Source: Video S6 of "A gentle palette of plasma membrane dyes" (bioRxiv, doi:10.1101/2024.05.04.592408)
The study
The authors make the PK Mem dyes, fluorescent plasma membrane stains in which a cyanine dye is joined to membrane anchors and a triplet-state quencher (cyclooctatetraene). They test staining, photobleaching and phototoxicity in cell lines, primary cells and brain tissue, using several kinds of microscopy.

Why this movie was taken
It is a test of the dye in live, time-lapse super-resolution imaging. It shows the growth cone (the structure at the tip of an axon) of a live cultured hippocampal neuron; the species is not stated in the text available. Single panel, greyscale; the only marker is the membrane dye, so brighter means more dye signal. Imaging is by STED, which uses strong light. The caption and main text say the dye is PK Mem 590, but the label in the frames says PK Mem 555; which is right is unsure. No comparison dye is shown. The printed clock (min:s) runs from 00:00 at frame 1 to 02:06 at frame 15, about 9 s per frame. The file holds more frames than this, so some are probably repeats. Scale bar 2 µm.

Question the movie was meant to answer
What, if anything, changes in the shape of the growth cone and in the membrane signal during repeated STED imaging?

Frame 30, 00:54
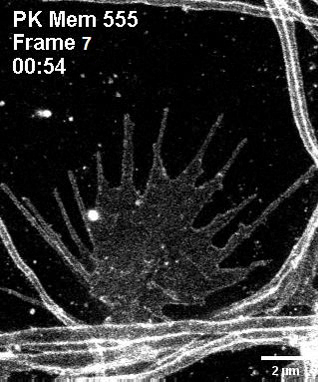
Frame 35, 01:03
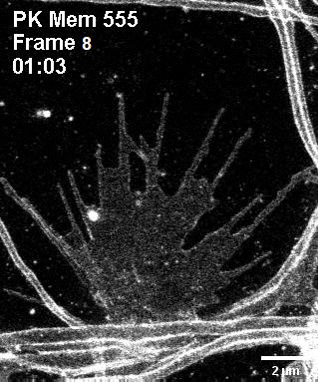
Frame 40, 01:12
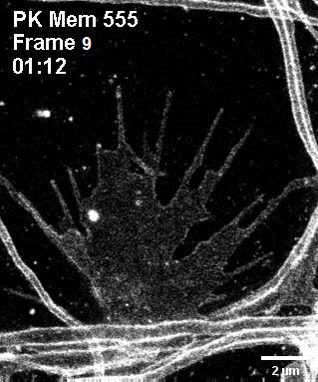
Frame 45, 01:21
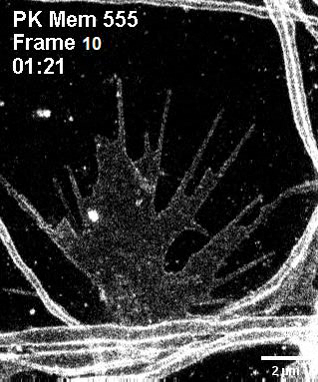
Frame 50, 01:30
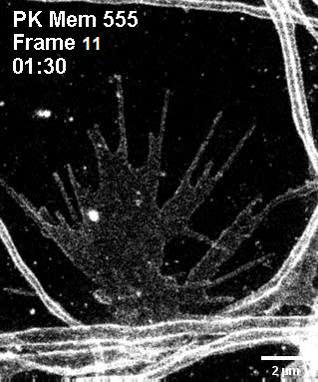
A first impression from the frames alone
A bridged window in the cone closes and leaves a brief ridge, a possible seam of overlapping or self-fused membrane. Seen: at 01:03 a strand links the two front filopodia around an open window. By 01:12 the window is filled with sheet and the strand is its margin. At 01:21 membrane lies beyond the strand, which is now a thick ridge with its inner end shifted rearward, and at 01:30 the ridge is gone. Known: closing a hole bounded by one cell's own membrane needs either edge-to-edge self-fusion or one flap sliding over another. Inference: the ridge could be the overlap or seam resolving within about 10-20 s. A simple fold or filopodium lying on the sheet would look similar. The flank window bridged at 01:21 widens instead, so a bridge alone does not cause closure.

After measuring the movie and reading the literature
Growth-cone gap closes, leaving a brief membrane ridge
At the tip of one growing nerve fibre, a gap of about half a square micron, fenced off by a thin strip of membrane, almost filled in within about nine seconds and left a bright ridge that shifted backwards and was gone within about another eighteen, probably an ordinary membrane fold; whether the membrane fused with itself was not tested.

First, what could not be tested. The movie is a flat, deconvolved projection with one dye. It cannot show height, number of membrane layers or continuity across a seam. The claim also rests on one event: 1 of 3 bridged windows, in one growth cone, closed with a ridge.

A growth cone advances by pushing thin veils of membrane between its finger-like filopodia. Here a gap between two front filopodia is open to the medium at 00:54 and fenced off at 01:03 by an oblique strip between them. The fenced gap measures about 0.5 um2 and is nearly as dark as background. At 01:12 sheet fills all but a slit of about 0.04 um2. The first reader's account is essentially right, with two corrections: closure was not quite complete at 01:12, and some membrane beyond the strip was already there at 01:03.

The strip becomes a ridge. Its peak rises from 2.2 to 3.1 to 3.5 times the sheet, and its centroid moves rearward by about 0.5 and then 0.4 um per 9 s while fixed particles stay still. Excess membrane signal in one fixed box rises to 0.67 and falls to 0.14 sheet-um2 by 01:30. Some measurements weaken this: ordinary edges reach up to 2.9 times the sheet, a random-line test did not single the ridge out, and boxes near the cone base also hold bright pixels. The case rests on position, shape, motion and timing more than on brightness.

I favour a transient fold or ruffle, a flap margin carried backwards as sheet fills the gap (inference, about 55%). Flat overlap, a collapsing filopodium and true self-fusion remain open. Fusion has no positive evidence.

The other two windows do not settle it. The left one filled with no ridge, but after its bridge had broken, so it needed no fusion. The flank one was bridged and stayed open. The other movies opened cannot test it.

The paper shows the bridged window in Fig. 6A under a different frame number, without comment, and omits the two later ridge states. Related behaviour is known: membrane-dyed growth cones form ridges lasting seconds, with self-contact, apparent filopodial fusion and local endocytosis (PMC3337222), and growth cone lamellipodia lift and ruffle as they retract (PMC4713067). No vesicle is resolved here. What is left as new is one sharp STED example of a measured window closing with a ridge at its margin; its mechanism is untested.

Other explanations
1. Flat overlap of two flaps without fusion, then slid apart or flattened: about 20%. For: the ridge lies at the closing margin and grows as the gap fills. Against: ridge peak of 3.5 x exceeds a plain 2 x, but this is weak evidence, since single edges reach up to 2.9 x.

2. True edge-to-edge self-fusion with the ridge as its seam: about 8%. For: a projected enclosed hole closes and the sheet looks uniform at 01:30. Against: nothing tests continuity; 0 of 2 other bridged windows showed it. The left window is not a clean control, because its bridge had broken before it filled.

3. A filopodium collapsing onto the sheet and being resorbed: about 12%. For: described in growth cones. Against: the strand at 01:03 has a sheet-like triangular base and by 01:21 is broad and ragged.

4. Scan, display or deconvolution artefact for the whole event: about 3%. Against: fixed particles do not shift and the change far exceeds that between repeats. Display gain may vary between states, so values are relative to sheet.

The last 2% is for causes not listed. If the strand stood above the glass, the window's front was never closed and no fusion is needed; the data cannot exclude this.

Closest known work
NEAREST: PMC3337222 (opened). Membrane dye in live Xenopus spinal growth cones shows dye-rich dorsal and marginal ridges forming and disappearing within seconds, contacts between adjacent filopodia and lamellipodia, apparent filopodial fusion, and local endocytosis at self-contact. Same: self-contact and transient dye-rich ridge. Differs: confocal FM dye, vesicle focus. What is left as new: only that, in one STED series, an enclosed window is measured as it closes, with the ridge at its margin; I found no such measurement in the passages read.

PMC4713067 (opened): DRG growth cone lamellipodia lift and ruffle during retraction; leading edges move at 30-100 nm/s. Differs: phase contrast, no windows.

PMC8355319 (opened): macrophage ruffles collide and seal, and with PI3K blocked they fail and fall back. Differs: macropinocytosis.

PMC8185649 (opened): sealing of transcellular holes in endothelial cells, with the WAVE complex. Same: a hole in one cell closes. Differs: cell type and hole origin.

PMC11507850 (opened): review; linear ruffles fold back at the edge and form within 1 min.

PMC3281045 (opened): retrograde actin flow in growth cones; the passages gave no absolute rate to compare.

Searches for self-contact elimination by membrane fusion returned no matching paper, so that literature is not covered.

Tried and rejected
Splicing or stage drift as a cause: rejected, fixed particles move less than 1 px. Full closure by 01:12: corrected, a small slit remains. Ridge as a general mark of closure: not supported, the left window filled without one, though its bridge had broken. Layer counting from brightness: abandoned, because of deconvolution and bright ordinary edges. Random-line significance test: negative. Whole-cone bright-object count: abandoned, the mask merged neurites and substrate particles with the cone. Other movies: unsuitable.

